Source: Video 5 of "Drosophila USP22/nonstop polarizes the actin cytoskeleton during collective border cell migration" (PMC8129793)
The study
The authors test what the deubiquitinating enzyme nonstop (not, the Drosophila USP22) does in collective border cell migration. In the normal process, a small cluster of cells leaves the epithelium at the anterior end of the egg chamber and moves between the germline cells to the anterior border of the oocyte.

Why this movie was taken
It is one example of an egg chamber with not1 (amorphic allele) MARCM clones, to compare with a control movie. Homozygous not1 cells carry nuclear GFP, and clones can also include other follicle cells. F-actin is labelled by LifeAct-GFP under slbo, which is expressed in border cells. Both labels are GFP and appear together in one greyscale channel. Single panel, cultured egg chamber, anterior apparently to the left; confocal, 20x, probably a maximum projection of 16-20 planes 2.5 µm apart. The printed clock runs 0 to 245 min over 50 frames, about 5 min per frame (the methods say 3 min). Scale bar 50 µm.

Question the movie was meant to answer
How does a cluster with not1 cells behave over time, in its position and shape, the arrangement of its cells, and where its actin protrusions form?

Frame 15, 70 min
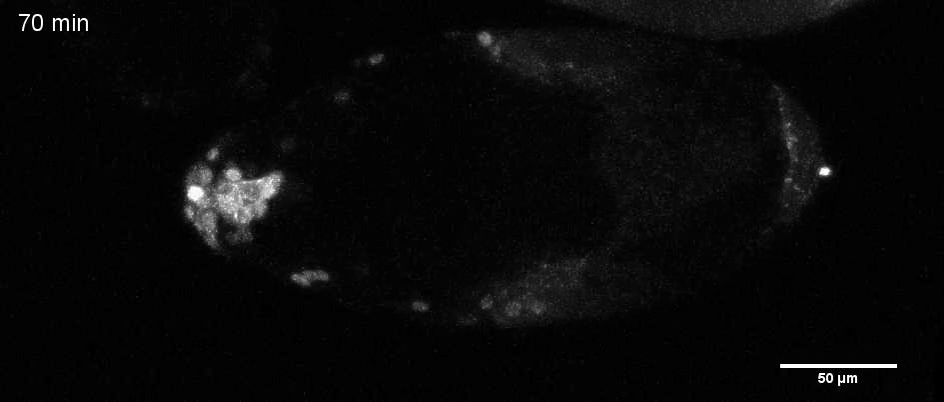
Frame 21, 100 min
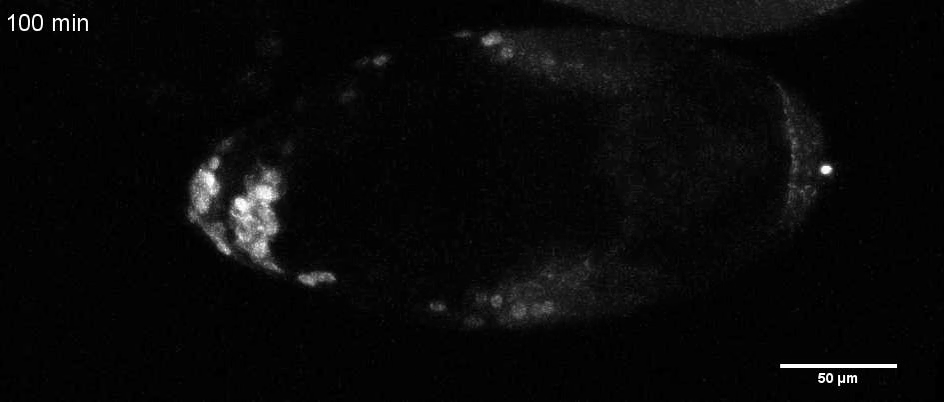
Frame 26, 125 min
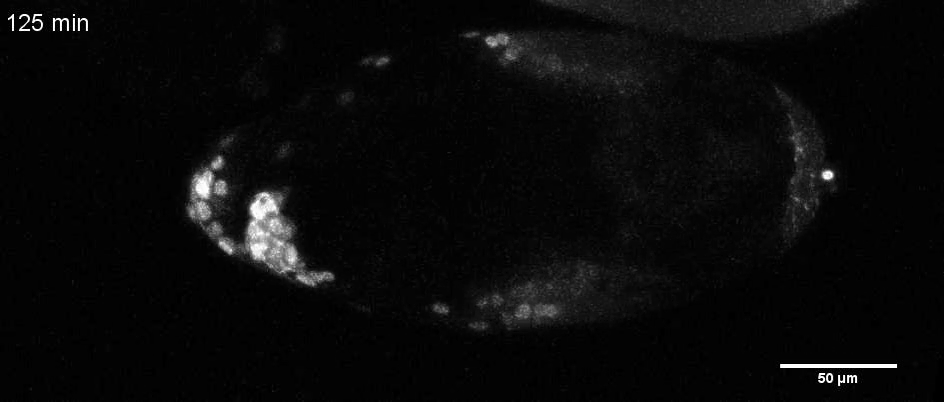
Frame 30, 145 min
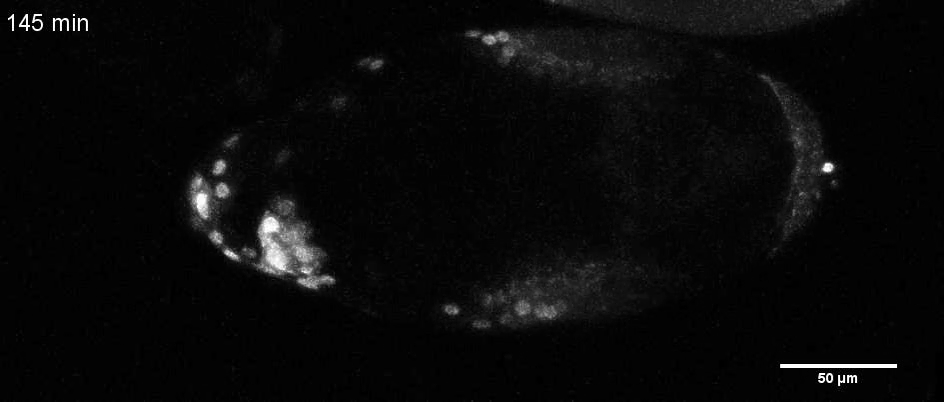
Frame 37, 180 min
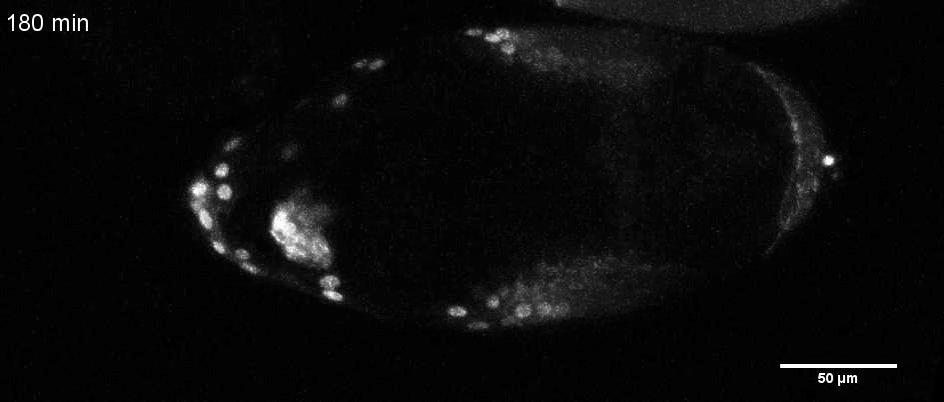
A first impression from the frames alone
The cluster turns as a body and swaps its front for its rear while staying whole. Seen: the oocyte-facing lobe present at 70-80 min is lost, the group becomes a band across the chamber, and the bright body at its midline end (105-125 min) is carried to the rear by 145 min and stays there. Cells from the side end come to face the oocyte. Known: normal clusters also tumble at times, but usually re-establish a leader. Inference: cohesion and force generation survive, while the memory of which side is the front is lost. This fits a defect in inside-outside or front-rear polarity of actin better than a defect in adhesion or motility. One chamber and a shared GFP channel cannot assign it to not1.

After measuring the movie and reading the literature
Mutant border cell cluster turns a quarter circle
In one nonstop-mutant fly egg chamber, the border cell cluster turned by about a right angle, largely as one body, while leaving the tip, carrying its first forward lobe round to the side and towards the back; the authors had already labelled this movie as tumbling with loss of direction.

Does the cluster turn as a body, and does its front become its rear? In this one chamber the first is largely right and the second is too strong.

As the mass pulls away from the anterior tip, from about 70 to 165 min, it turns counter-clockwise on screen. Step-by-step registration gives about 95 degrees, and 76-135 degrees over many mask sizes, time steps and filters. Direct matching of frames 30-40 min apart, which does not add up small steps, gives 50-80 degrees in 6 of 6 tests. The rest of the chamber gives zero. All three followed landmarks move the same way round the centre.

Other results limit this. The landmarks turn by different amounts, from about 45 to 108 degrees, and the three-point fit gives only 37-65. Direct matching across the full 90 min is ambiguous, with -120 or +130 degrees for f16-34. So deformation or cell exchange is mixed in, and one projection with one colour cannot separate them. The bright body ends on the anterior-upper flank, not exactly at the rear. A quarter turn, perhaps somewhat more, is the fair statement.

In the one control movie with this reporter the cluster turns 12-36 degrees in 260 min and keeps a forward protrusion. The other not1 movie with this reporter, of an attached cluster, could not be decided: large masks show almost no turn, small masks disagree among themselves. The coherent turn is therefore seen in 1 of 3 measured movies, and I cannot say that it belongs to not1.

I think this is the known rotating mode of border cells, appearing early in a cluster without a lasting front (about 0.7). Uneven release from the tip may contribute, since the turn is fastest during separation. Cell exchange as the main cause remains possible (0.2). Rolling on nurse cells was tested and not supported. The polarity mechanism and the loss of a 'memory' of the front are untested here.

The paper already reports the main point. Its legend to this movie says early tumbling, loss of direction and multidirectional protrusions, with a tumbling index of 100%. Fig. 4 plots tumbling, Fig. 3 shows the shift of F-actin to inner junctions, and Fig. 9 draws the polarity defect leading to tumbling. A reviewer had asked whether this was exchange and not rotation, and this movie was the reply. Rotation of whole clusters has also been measured in 3D by others (PMC5382290). Only an angle for one cluster is added.

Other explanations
1. Cells exchange places, or nuclei shift between planes, and imitate a turn: about 0.2 as the main cause. For: unequal landmark angles, sudden brightening of B at f22, ambiguous long-range match. Against: 6 of 6 direct 30-40 min matches favour a turn of 50-80 degrees.
2. Passive swing during uneven detachment: about 0.35 as a contribution. For: the turn is fastest at f16-24, while the mass leaves the tip cells. Against: turning continues, more slowly, to about f34. Not separable from active turning here.
3. Rolling along a nurse cell: not supported; correlation of turn with sideways shift only 0.13-0.42.
4. Drift or turning of the chamber: excluded as the source of the turn (0 degrees).
5. Normal variation: not excluded. One control movie measured; the paper's controls tumble in about 10% of early frames (Fig. 4 C, n = 5), and wild-type clusters do rotate.

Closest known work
PMC8129793 (source; passages, Figs 3, 4, 9, Table S1 and review history opened): same movie, same tumbling claim and same mechanism; lacks a rotation angle. PMC5382290 (passages read): rotating and running modes of border cell clusters measured in 3D, with rotation of the whole cluster reported to move leaders to the side or rear, and neighbour exchange as a separate process; the passages read do not concern not1. Lin 2014 and Lucas 2013, cited by the source for early tumbling on loss of Hippo signalling, were not opened. PMC9556596 (coordination by Rac1 pools): abstract opening only, not opened. Left as new: only an angle for one cluster.

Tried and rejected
Contrast with Video 4: a first measurement suggested almost no turn (5 degrees), but smaller masks and longer steps disagree; withdrawn as a claim. Rolling on nurse cells: correlation only 0.13-0.42. Later reverse turn (f34-46): -7 to -42 degrees by registration, but B has nearly the same bearing at f36 and f44 (146 and 149); not claimed. A 180-degree swap: not supported by bearings; direct f22-34 raw matching gave -170 (0.72) nearly tied with +80 (0.70), so matching alone cannot decide, and stepwise tracking favours the smaller angle. Outline orientation: unusable, because follicle nuclei merge with the cluster.

